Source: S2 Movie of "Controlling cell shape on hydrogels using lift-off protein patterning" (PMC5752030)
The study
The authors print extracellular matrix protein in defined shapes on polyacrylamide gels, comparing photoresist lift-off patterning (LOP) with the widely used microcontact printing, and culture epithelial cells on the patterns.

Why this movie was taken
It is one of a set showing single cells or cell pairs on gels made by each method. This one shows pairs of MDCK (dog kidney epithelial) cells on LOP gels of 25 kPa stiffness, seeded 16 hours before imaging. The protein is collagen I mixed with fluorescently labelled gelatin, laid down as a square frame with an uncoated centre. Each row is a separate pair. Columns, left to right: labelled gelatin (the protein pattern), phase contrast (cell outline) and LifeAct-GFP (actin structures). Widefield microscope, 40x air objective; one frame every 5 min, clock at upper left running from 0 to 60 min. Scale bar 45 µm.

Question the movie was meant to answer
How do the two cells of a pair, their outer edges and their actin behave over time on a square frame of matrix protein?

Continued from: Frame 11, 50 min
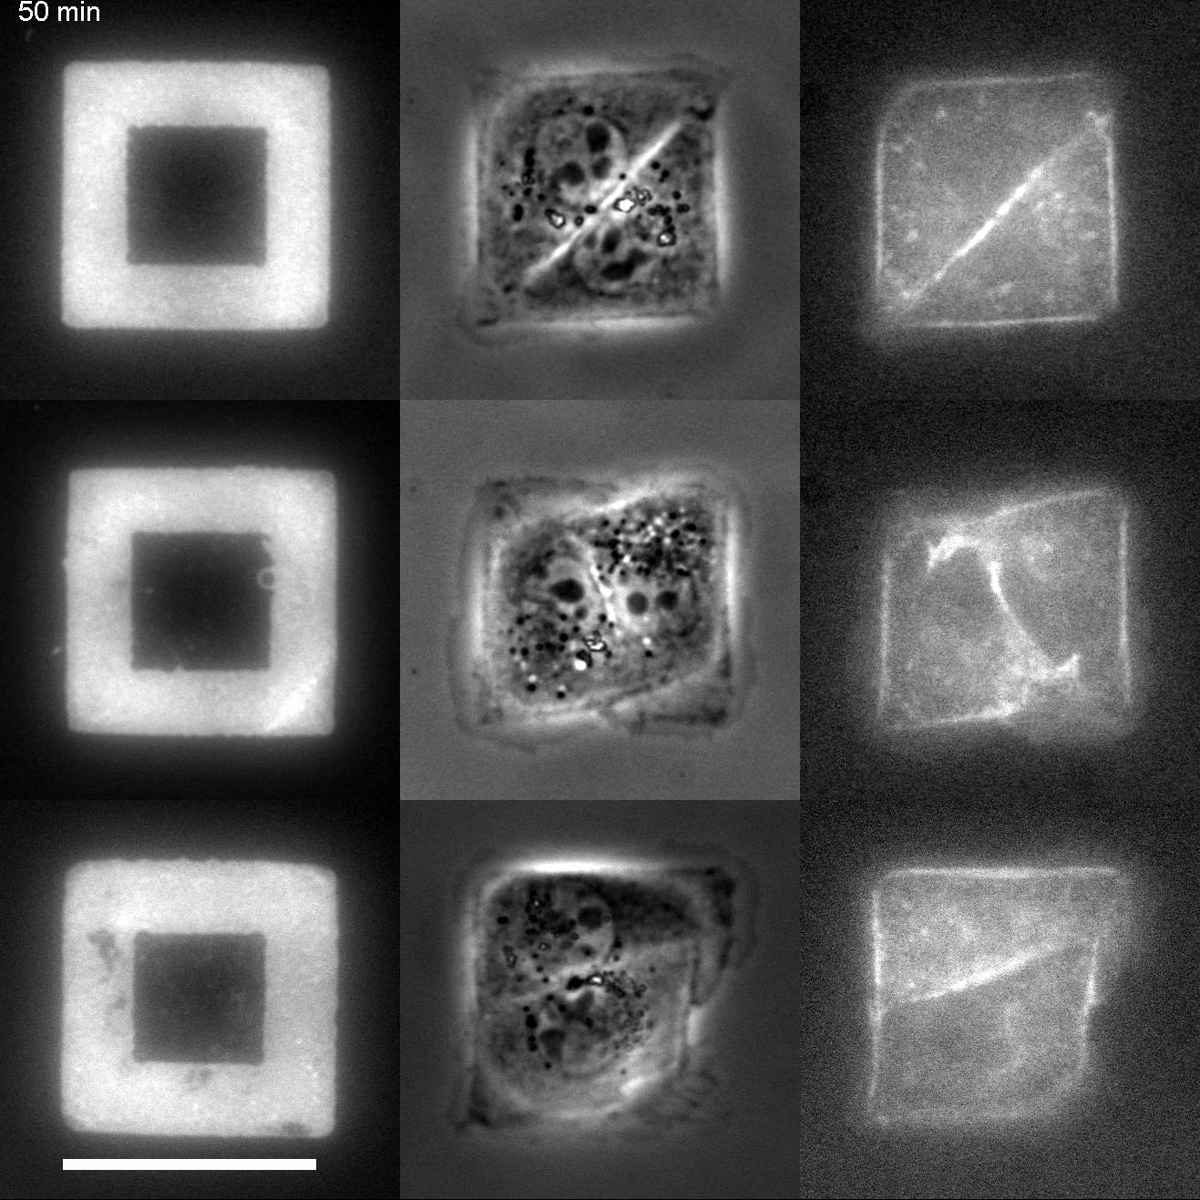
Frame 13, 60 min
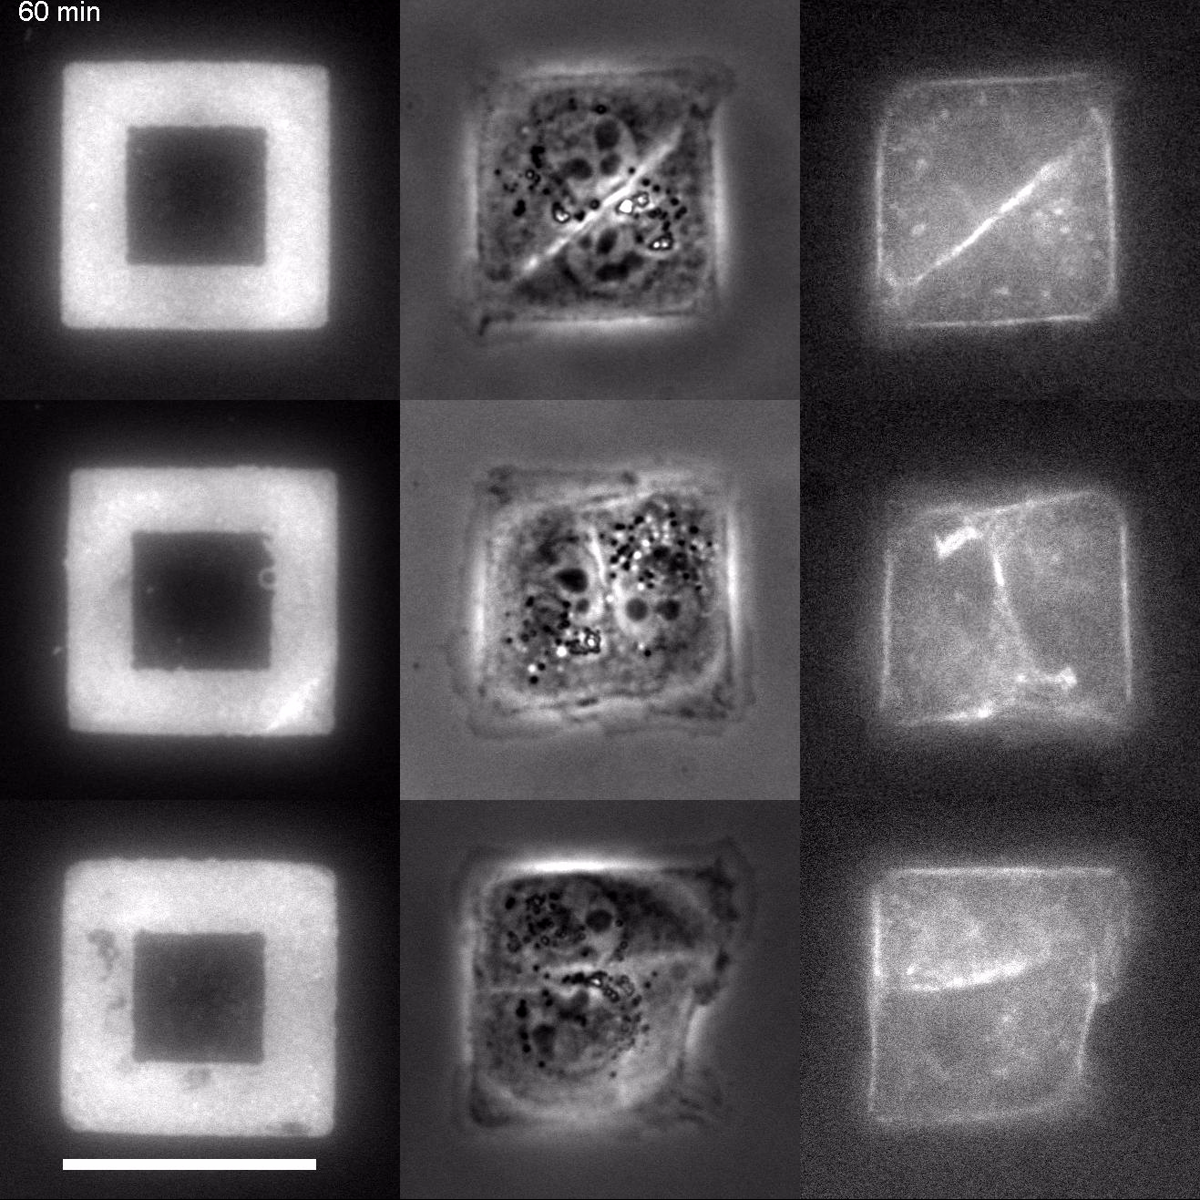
The middle pair's actin is now following its membrane back into the vacated corners, so its lag is ending. At the second corner, LifeAct gathers into a knot on the lower edge by 55 min, then extends by 60 min as a thin bundle toward the corner, while the dense band at the contact's foot shrinks to a small clump. This probably reflects a new edge cable assembling on fresh adhesions as the old contractile arc is dismantled. The gelatin there is now pulled slightly further in than at 0 min, consistent with renewed traction. At the first corner a faint edge line returns, and the old dense actin is left as an isolated bar, largely separated from the contact. The contact now stands about 80° from its starting direction, so its feet have passed both vacated corners and each corner has probably changed hands between the two cells.

In the bottom pair, junctional actin shortens away from the protruding side, though the phase boundary persists. The adjacent sheet gains a LifeAct-marked rim, and the lower cell's corner retraction does not progress. In the top pair, junctional actin curves onto an outer edge at one foot and fades at the other.

Within this hour, the frame sets a square limit to which membrane can return, while the joined cells turn and their adhesions and junctional actin keep remodelling inside it.

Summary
Each MDCK pair behaves as a minimal epithelium. Collagen adhesions anchor its edges, contractile actin probably spans between them, and a cadherin-based contact joins the two cells. At 0 min all three pairs fill the square and cover its bare centre. In the middle pair, one corner retracts by 10 min and the diagonally opposite corner by 20 min. Ruffled membrane re-covers both by 50 min, and edge actin begins to follow by 60 min.

The contacts turn as the cells move around each other. All three turn clockwise as displayed, by roughly 20–25° (top), 40–45° (bottom) and 80° (middle), and the nuclei shift the same way. The middle contact's feet sweep past the two corners that retracted, so each corner was probably handed from one cell to the other. The bottom pair's lower cell retracts from one free corner between about 35 and 45 min and has not recovered it by 60 min.

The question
The movie answers this partly. The frame sets the outer shape: the top pair stays nearly square throughout, though its edge actin rounds off at two corners, and the middle pair loses two corners (20, 30 min) then re-covers them (50, 60 min). The limit is not absolute, since thin skirts overhang the matrix and the bottom pair ends with a notched side. Actin lines most outer edges, lags behind re-spreading membrane, and strengthens or fades along contacts that persist in phase. The cells stay joined while turning around each other (compare 0, 30 and 60 min). Three pairs, one hour and no adhesion or myosin marker leave the mechanism open, although small shifts of the gelatin corners hint at changing traction. The companion movie of pairs on stamped gels also shows contacts turning and corners being lost and regained, so neither is special to lift-off patterns; six pairs are too few to compare the methods.

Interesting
1. The pairs turn, but probably without a fixed handedness. All three turn clockwise here, which chance gives one time in four, yet on the stamped gels two of three pairs turn counterclockwise. In other work, isolated Caco-2 nuclei all turn clockwise (PMC12387757), whereas rotating T84 clusters choose either direction (PMC9943890). I am confident of the turning. Scoring many pairs, with myosin or formin perturbed, would test what drives it.

2. The middle pair's dense actin bars travel in with the contact's feet, then settle by 45–50 min close to two inner corners of the frame and stay there to 60 min. Adhesions at the matrix's inner border may hold them, or they may be remnants of old contact feet. Confidence is low to moderate. Paxillin and E-cadherin imaging, with differently sized bare centres, would distinguish these.

3. The printed square may report traction. Where a cell lets go, the gelatin corner moves outward, by about 0.25 µm at each middle-pair corner (10, 20 min) and 0.5 µm at the bottom pair's corner (50 min). The middle corners return to or inside their starting places by 60 min as membrane re-covers them. Slow drifts of up to about 0.2 µm at the top pair's corners set the caution. Confidence is moderate. Traction microscopy with beads, followed by cell removal, would test it.

